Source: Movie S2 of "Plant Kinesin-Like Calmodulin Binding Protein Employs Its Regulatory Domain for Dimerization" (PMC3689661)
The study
The authors use crystal structures, solution biochemistry and in vitro microtubule assays to ask what the C-terminal regulatory domain of Arabidopsis KCBP (kinesin-like calmodulin binding protein) does. They compare purified fragments of the motor with and without this domain.

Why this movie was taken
It is a gliding assay with purified proteins, with no cells. The fragment is KCBP (residues 820-1225), which has the motor head and the predicted N-terminal dimerization segment but lacks the C-terminal regulatory helix and negative coil. Motors are attached to the surface of a flow cell through an anti-His antibody; microtubules and 1 mM ATP are then added. The bright rods are labelled microtubules, polarity-marked so that the minus end is the brighter end; the motor itself is not visible. Single greyscale panel. The methods state one image every 10 s for 10 min, which fits the 61 frames. No clock or scale bar is printed.

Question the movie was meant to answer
Do microtubules move on a surface coated with this fragment and, if so, in which direction relative to their bright ends, how fast and how steadily?

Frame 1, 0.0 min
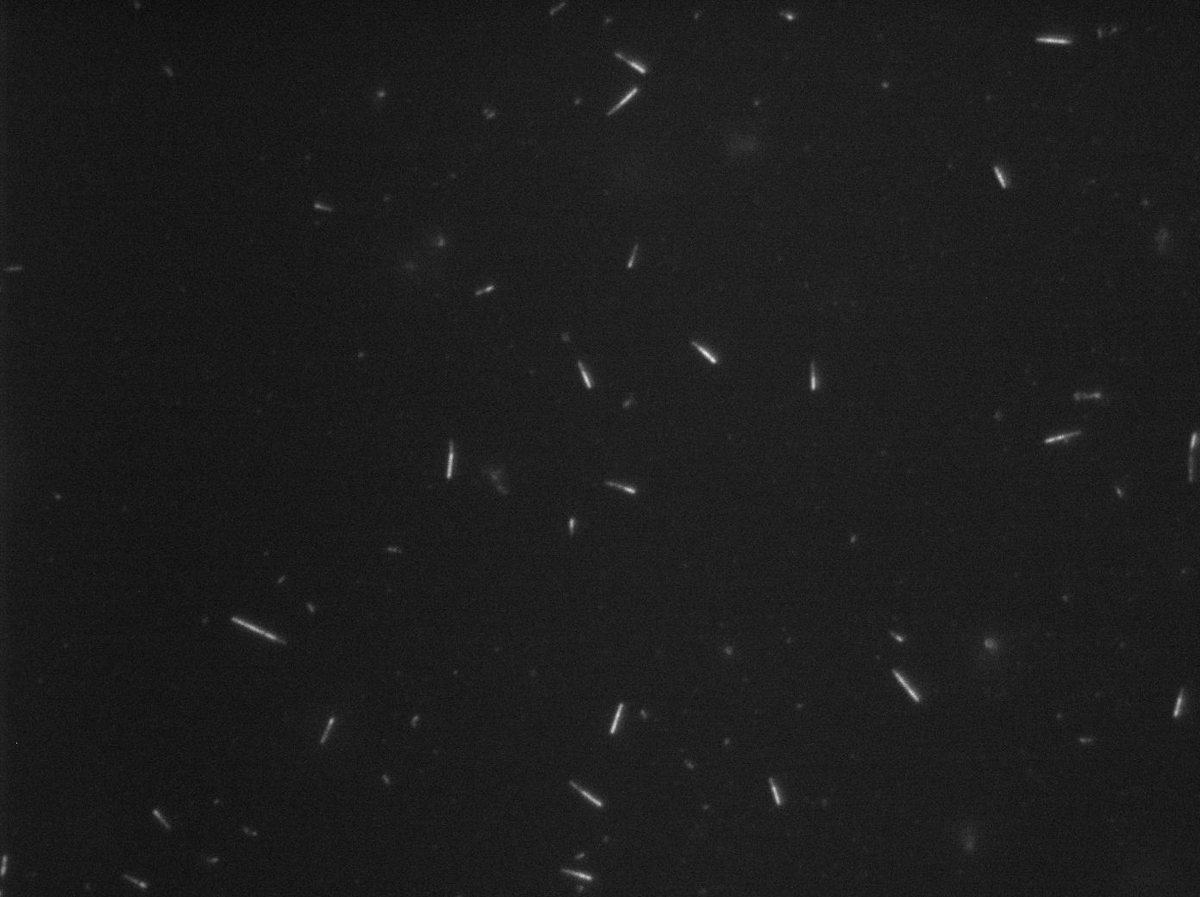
KCBP is a plant kinesin-14, a family whose motors generally move toward microtubule minus ends. Each head couples ATP turnover to binding and releasing the lattice, and in other kinesin-14s a swing of the N-terminal neck provides the minus-end-directed stroke. In KCBP, calcium-calmodulin is known to bind the C-terminal regulatory helix and weaken microtubule binding. This fragment lacks that helix and the negative coil, so the assay asks whether the head and the predicted N-terminal dimerization segment suffice for directed transport. Because antibody holds the motors on the glass, their stepping would push the microtubules: motors walking toward the minus end should drive each filament plus end first, with its bright minus end trailing.

At the start, microtubules are already held at the surface, probably by the motors, since dozens of short, straight rods lie sharply focused along their length. They point in many directions, so any shared drift from flow should be distinguishable from motor-driven gliding along each filament's own axis. Several, including most of those in the close-up, have a bright minus-end segment grading into a dimmer plus-end extension; others look nearly uniform and will report direction poorly. ATP is present, so the motors may already be cycling, but one frame cannot show motion.

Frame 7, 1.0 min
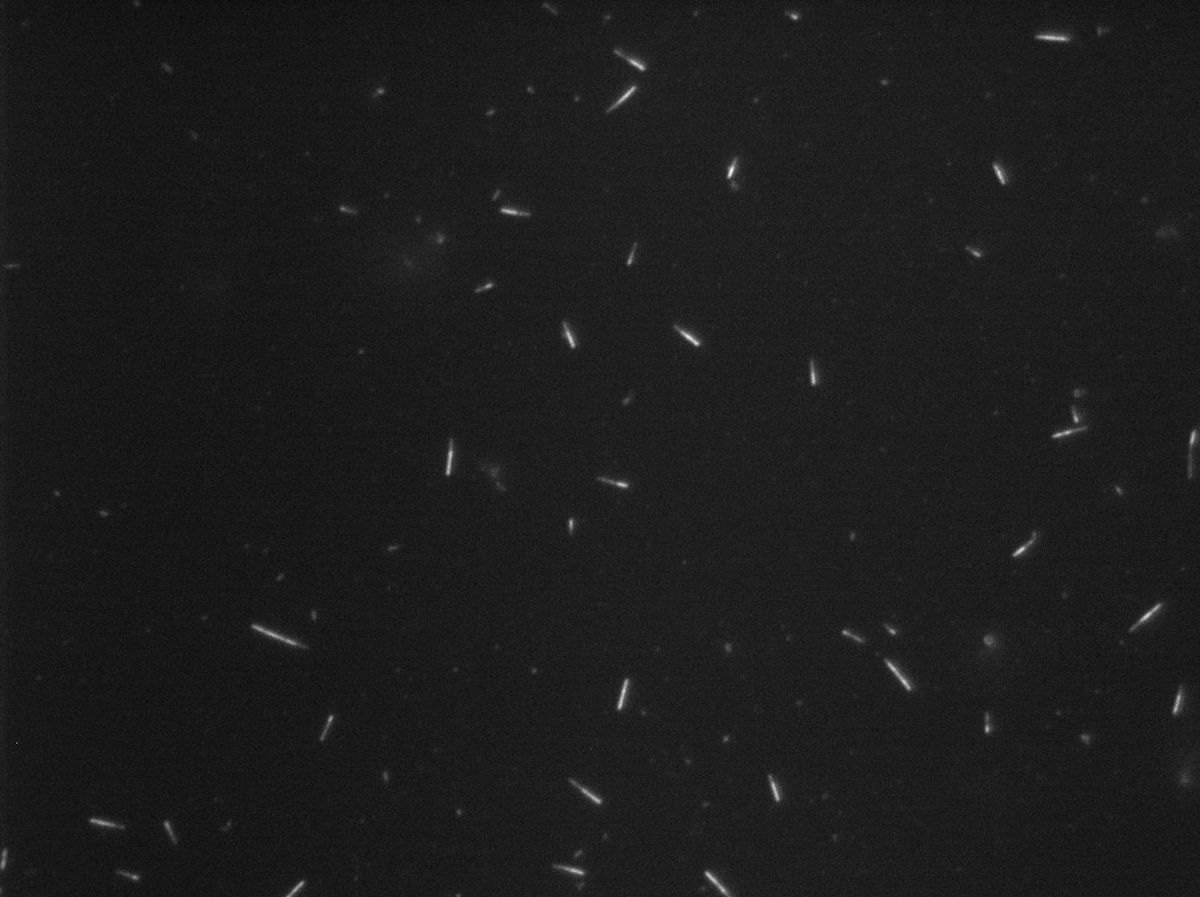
The truncated KCBP motors are already moving microtubules, and the direction fits minus-end-directed stepping. In the rods whose polarity is readable, including a short one that advances more than its own length and the long one, the dim plus end leads and the bright minus end trails. Gliding runs along each filament's axis and in different directions, which flow or the slight shared drift of the field could not produce. The head plus predicted dimerization segment therefore appears sufficient for directed transport, without the regulatory helix or negative coil.

Speeds differ widely. The fastest rods make headway through most of the minute but in unequal 10 s steps, some creep, and many, some clearly polarity-marked, stay put. Stalled rods are probably held by inactive motors or stuck nonspecifically to the glass, while creeping ones, and the brief lulls of the fast ones, may reflect drag from such attachments.

More microtubules also land from solution and come into sharp focus, so the surface is still capturing filaments.

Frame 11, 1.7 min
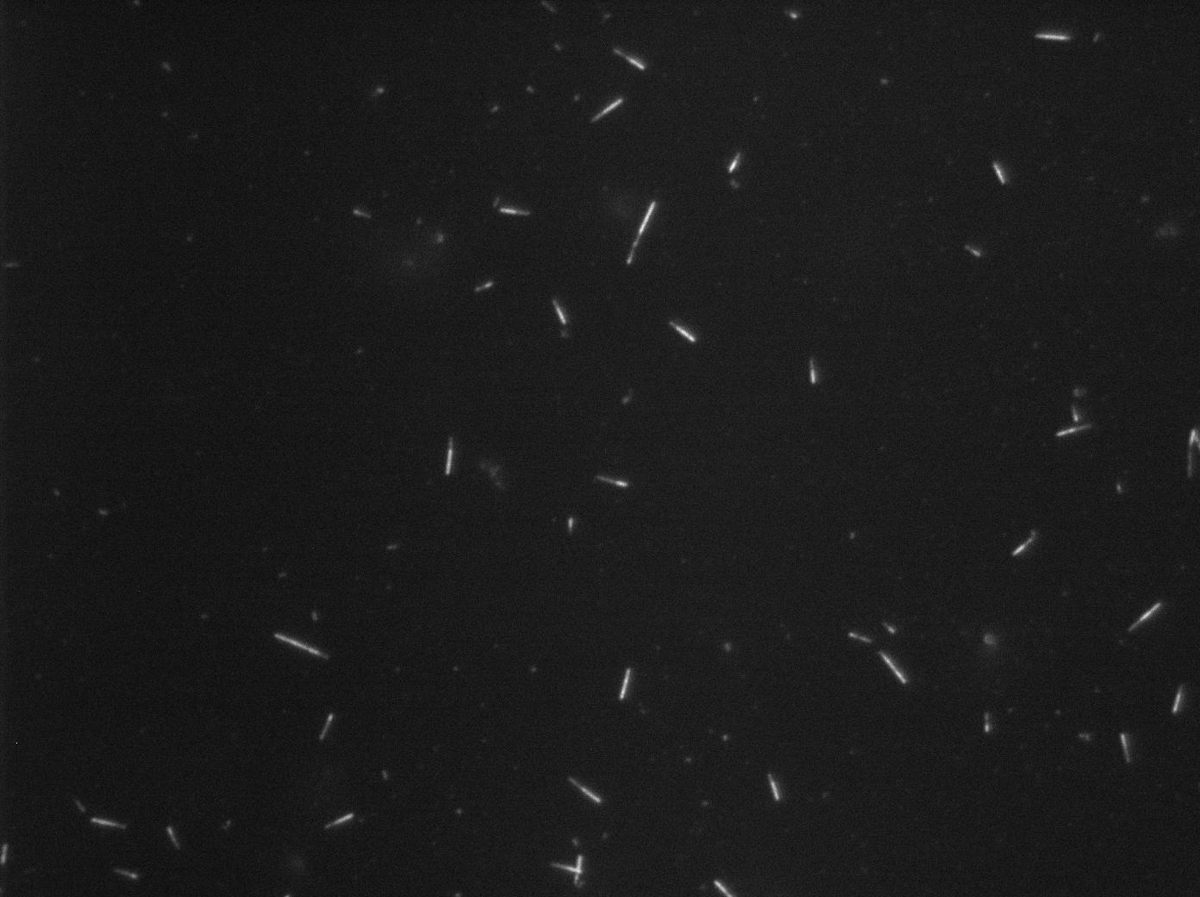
The surface-bound KCBP fragments keep pushing the same microtubules in the same direction, as sustained minus-end-directed stepping would. The long filament advances by similar amounts in each interval, covering nearly half its length in all. A shorter polarity-marked one glides most of its length dim plus end first, on a different heading. Neither visibly pauses or reverses, so motor turnover under each seems steady enough to keep it attached and moving.

Not every run lasts. A clearly marked rod that had glided most of its length stops at about 1.2 min and stays put, while its neighbours carry on. Other filaments only creep, and many remain parked, including several with clear bright minus ends. Such differences between neighbours, including a stop by a working mover, favour local differences in active motors or nonspecific sticking over a general lack of ATP.

Capture also continues. One filament passes from blurred to sharp as it settles, while another lands across a resident rod. The long rod appearing beside a short one is probably a landing along nearly the same axis, not polymerization: it appears at full length between consecutive frames, after an out-of-focus haze there.

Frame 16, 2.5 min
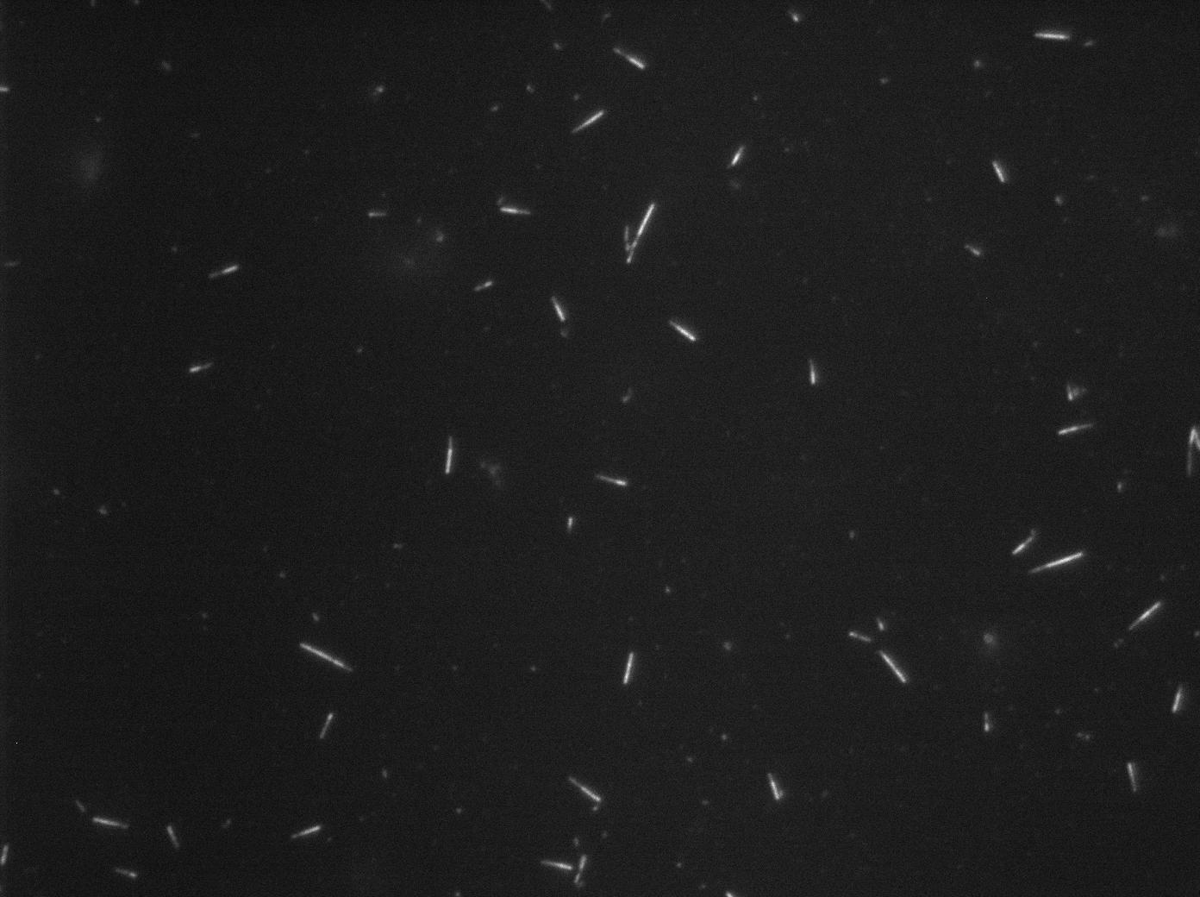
The same KCBP-driven microtubules continue along their own axes, still consistent with minus-end-directed stepping. The long filament advances about half its length again at a fairly even pace, while two short polarity-marked rods cover roughly a full length each, dim plus end first, on different headings. Travelling that far without detaching implies that fresh surface motors engage the leading plus end as those at the trailing minus end let go. The short rods keep up with or slightly outpace the long one, so speed among movers does not simply scale with filament length, and therefore probably not with motor number alone.

The resident rod that a second filament had landed across now slides out from the crossing, dim end first, while the newcomer stays in place. A filament lying across it therefore did not lock the resident down, so its motors could still move it against that contact. Many polarity-marked neighbours remain parked, and a few creep.

Capture continues: several filaments land, including one that goes from hazy to sharp within an interval and one beside a stationary long rod.

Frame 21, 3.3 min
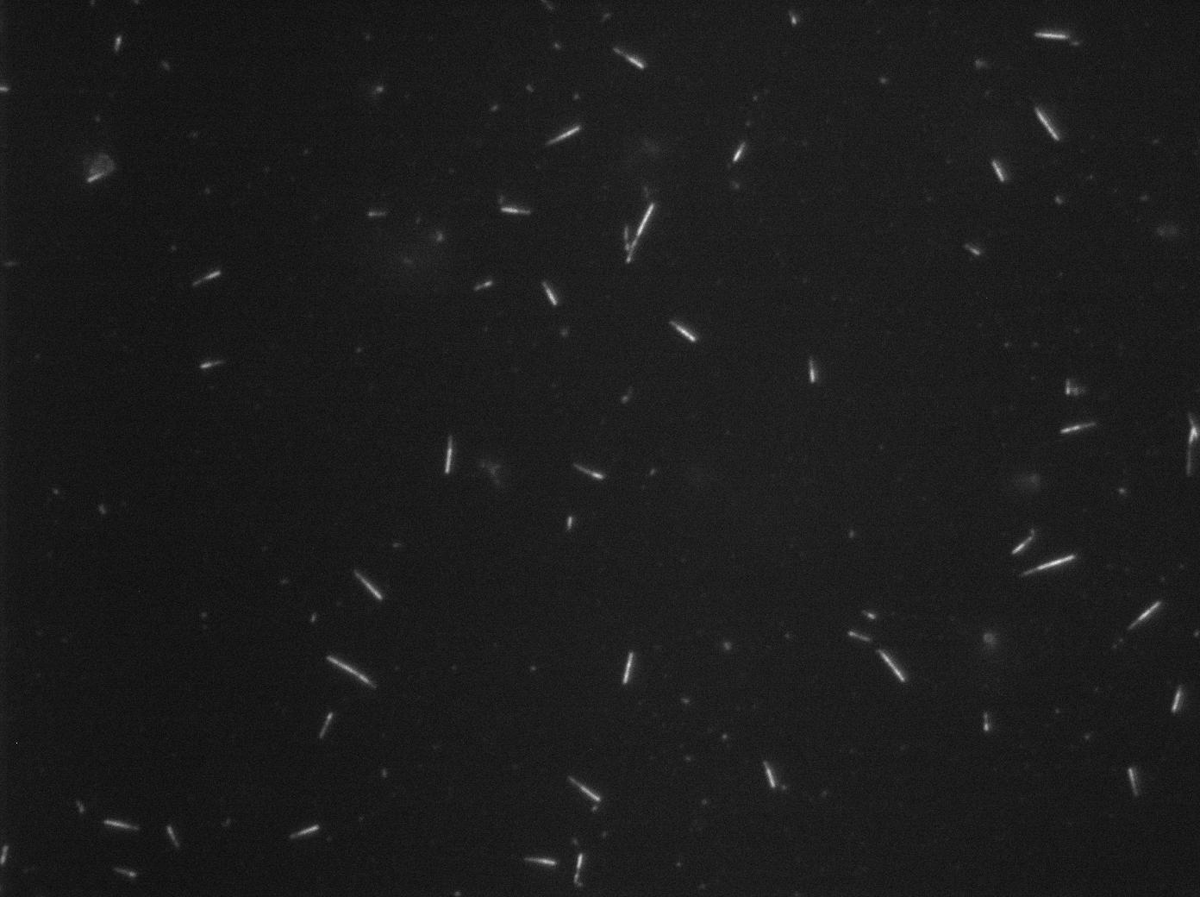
The truncated KCBP motors sustain plus-end-leading, and so minus-end-directed, transport, and the filaments' paths now curve. The long microtubule again covers about half its length while its heading turns several degrees. A short polarity-marked rod turns similarly as it advances about three-quarters of its length, and another covers a similar fraction after standing still through the previous interval. The free leading tip probably fluctuates thermally before the next surface motor catches it, and the rest of the filament follows.

Other filaments move less, including a short rod gliding in nearly the opposite direction with its bright minus end trailing. Two rods that had each already travelled well over a length stop instead and stay still for most of the interval. No readable mover reverses. Opposed headings in the same field with one consistent polarity strengthen the case for motor-driven directionality over flow, and stops and starts at different moments in neighbours point to local causes.

Landing alone does not ensure gliding. Two new, fairly long filaments settle from haze into sharp focus; one then stays put and the other at most creeps. ATP is shared, so local motor activity or sticking probably limits them, as for the many long-parked neighbours.

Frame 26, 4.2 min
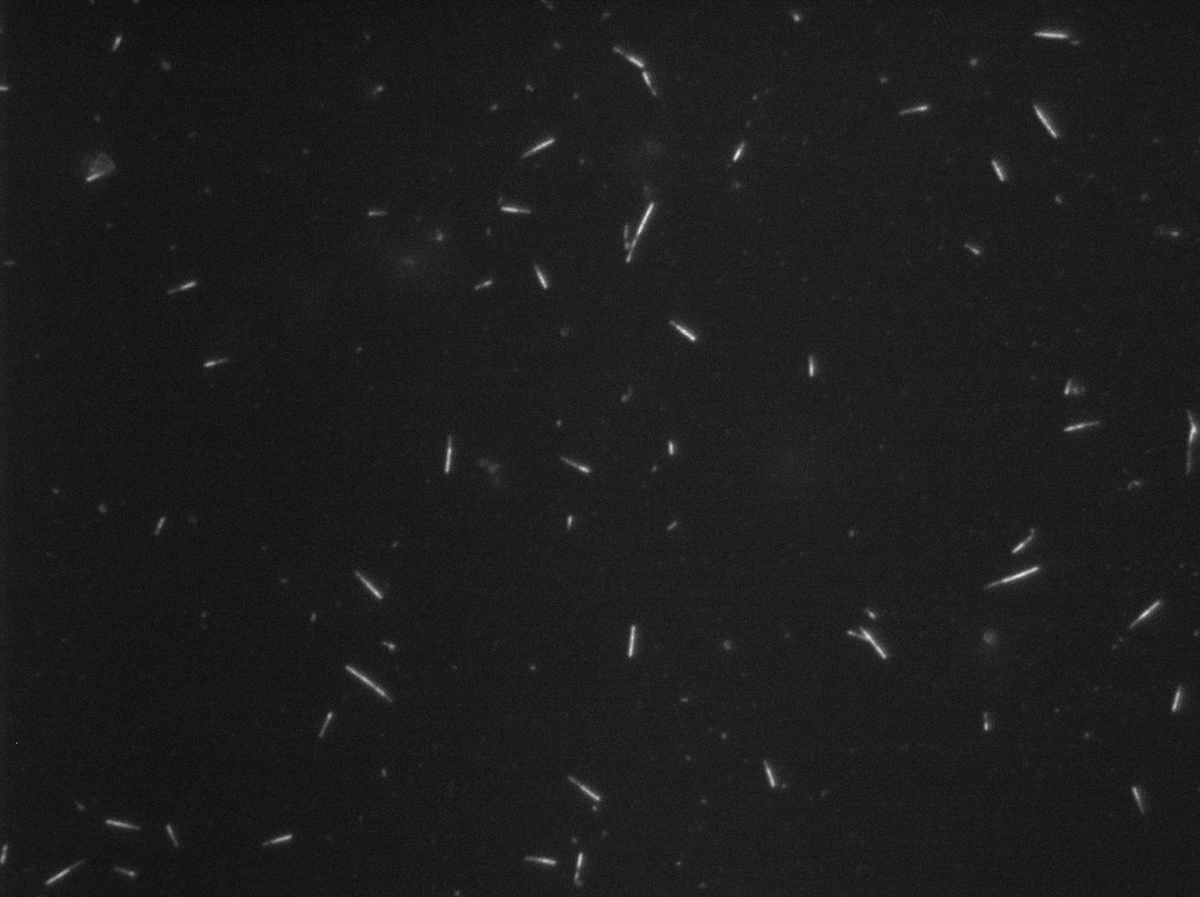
The truncated KCBP motors keep pushing microtubules plus end first, and crowding begins to test that transport. A second long filament, captured earlier and nearly still until now, speeds up and covers roughly 60% of its length with its bright minus end clearly trailing, while the original long mover slows to a little over a third of its own. Several shorter rods travel close to a full length on other headings, and a polarity-marked one moving nearly across their paths also trails its bright end. An upright rod that had paused for most of a minute restarts and covers about three-quarters of its length, so a stop need not be permanent; the bond holding it probably let go.

One mover runs its leading end into a small parked rod and pushes its tip across while the obstacle stays put. The attached motors therefore generate enough force to carry a filament's tip past this contact, probably because it can ride over the obstacle while motors behind it keep stepping.

A rod that looks nearly uniform also glides clearly but slowly, so it shows motility without a readable direction. Most parked neighbours remain still. Several more filaments land, one end-to-side against a resident rod. A hazy, out-of-focus filament approaches and then fades without landing there, so reaching the surface does not guarantee capture.

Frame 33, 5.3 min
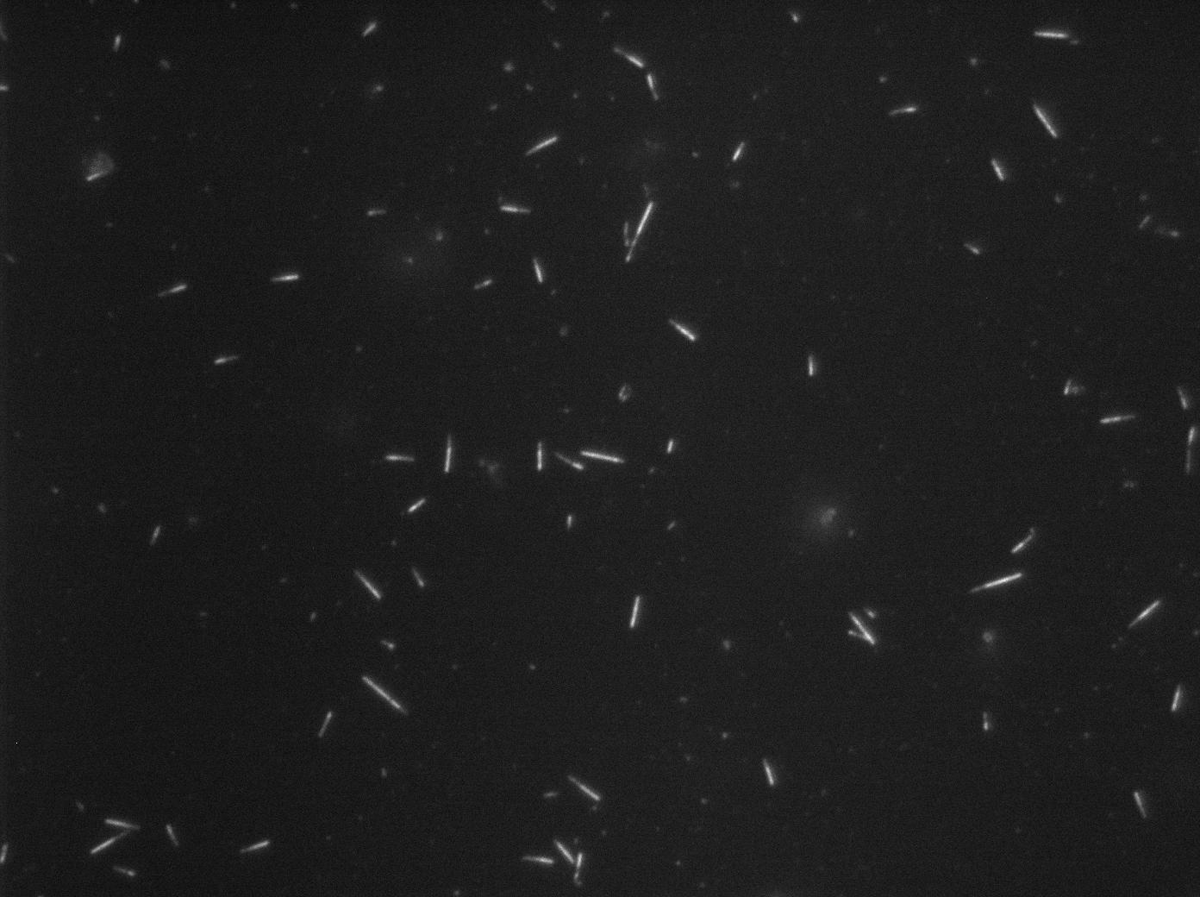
The surface-bound KCBP fragments still drive plus-end-leading gliding, but one mover now stalls. A long filament advances steadily for about half a minute, covering over a third of its length, then stays put. A nearby short rod keeps moving evenly through nearly a full length, so ATP is not exhausted. The long filament has probably reached an inactive motor or a sticky patch that active motors cannot overcome.

Other polarity-marked rods travel roughly a full length with bright minus ends trailing. Two neighbours creep in opposite directions, each still dim end first, again arguing against flow.

Newly landed microtubules differ at once. One glides nearly its own length within about 40 seconds of appearing and another moves more slowly, dim end first, so motors can engage a filament soon after capture. A third swivels back and forth with little net travel, probably tethered at one point or by very few motors. Others simply park.

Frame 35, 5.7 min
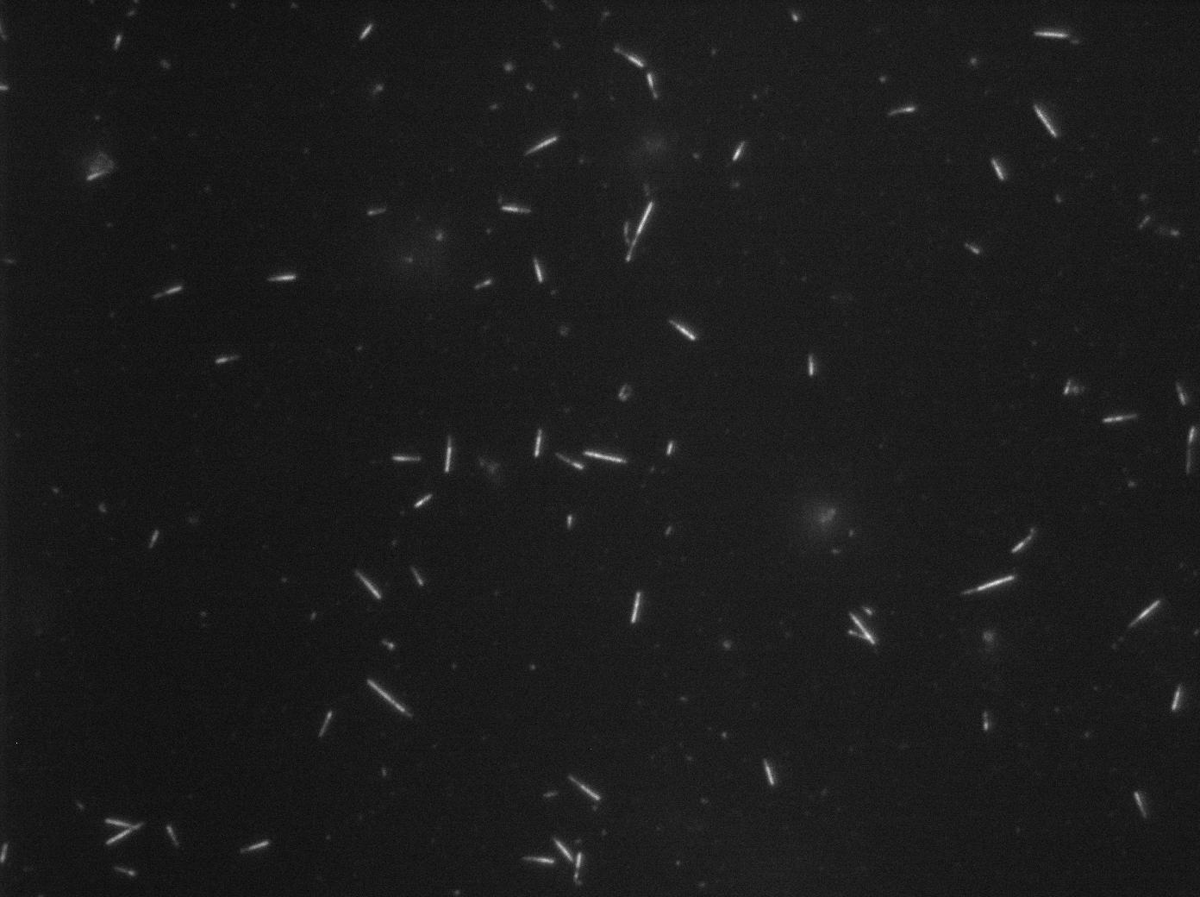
The truncated KCBP motors keep up the same polarity-consistent, minus-end-directed transport. In about 20 seconds, a short marked rod glides nearly half its length with its dim plus end leading, in similar steps. A long filament elsewhere moves on a nearly opposite heading, also trailing its bright minus end. An upright rod covers a similar fraction of its length while its axis tilts a few degrees, probably because its leading tip was captured slightly off its previous line.

Another mover pushes its dim leading tip across the dim end of a parked rod that it had just reached, but its advance shortens from one step to the next. The parked rod does not shift, so the contact lets the tip over without dragging the neighbour along; whether the contact itself slows the mover cannot be told yet.

Motion is not uniformly smooth elsewhere: one long filament barely moves at first, then advances about a tenth of its length. Intermittent drag from a weak attachment could explain this, although two intervals cannot establish a pause. Many neighbours remain parked, and no new landing is clear.

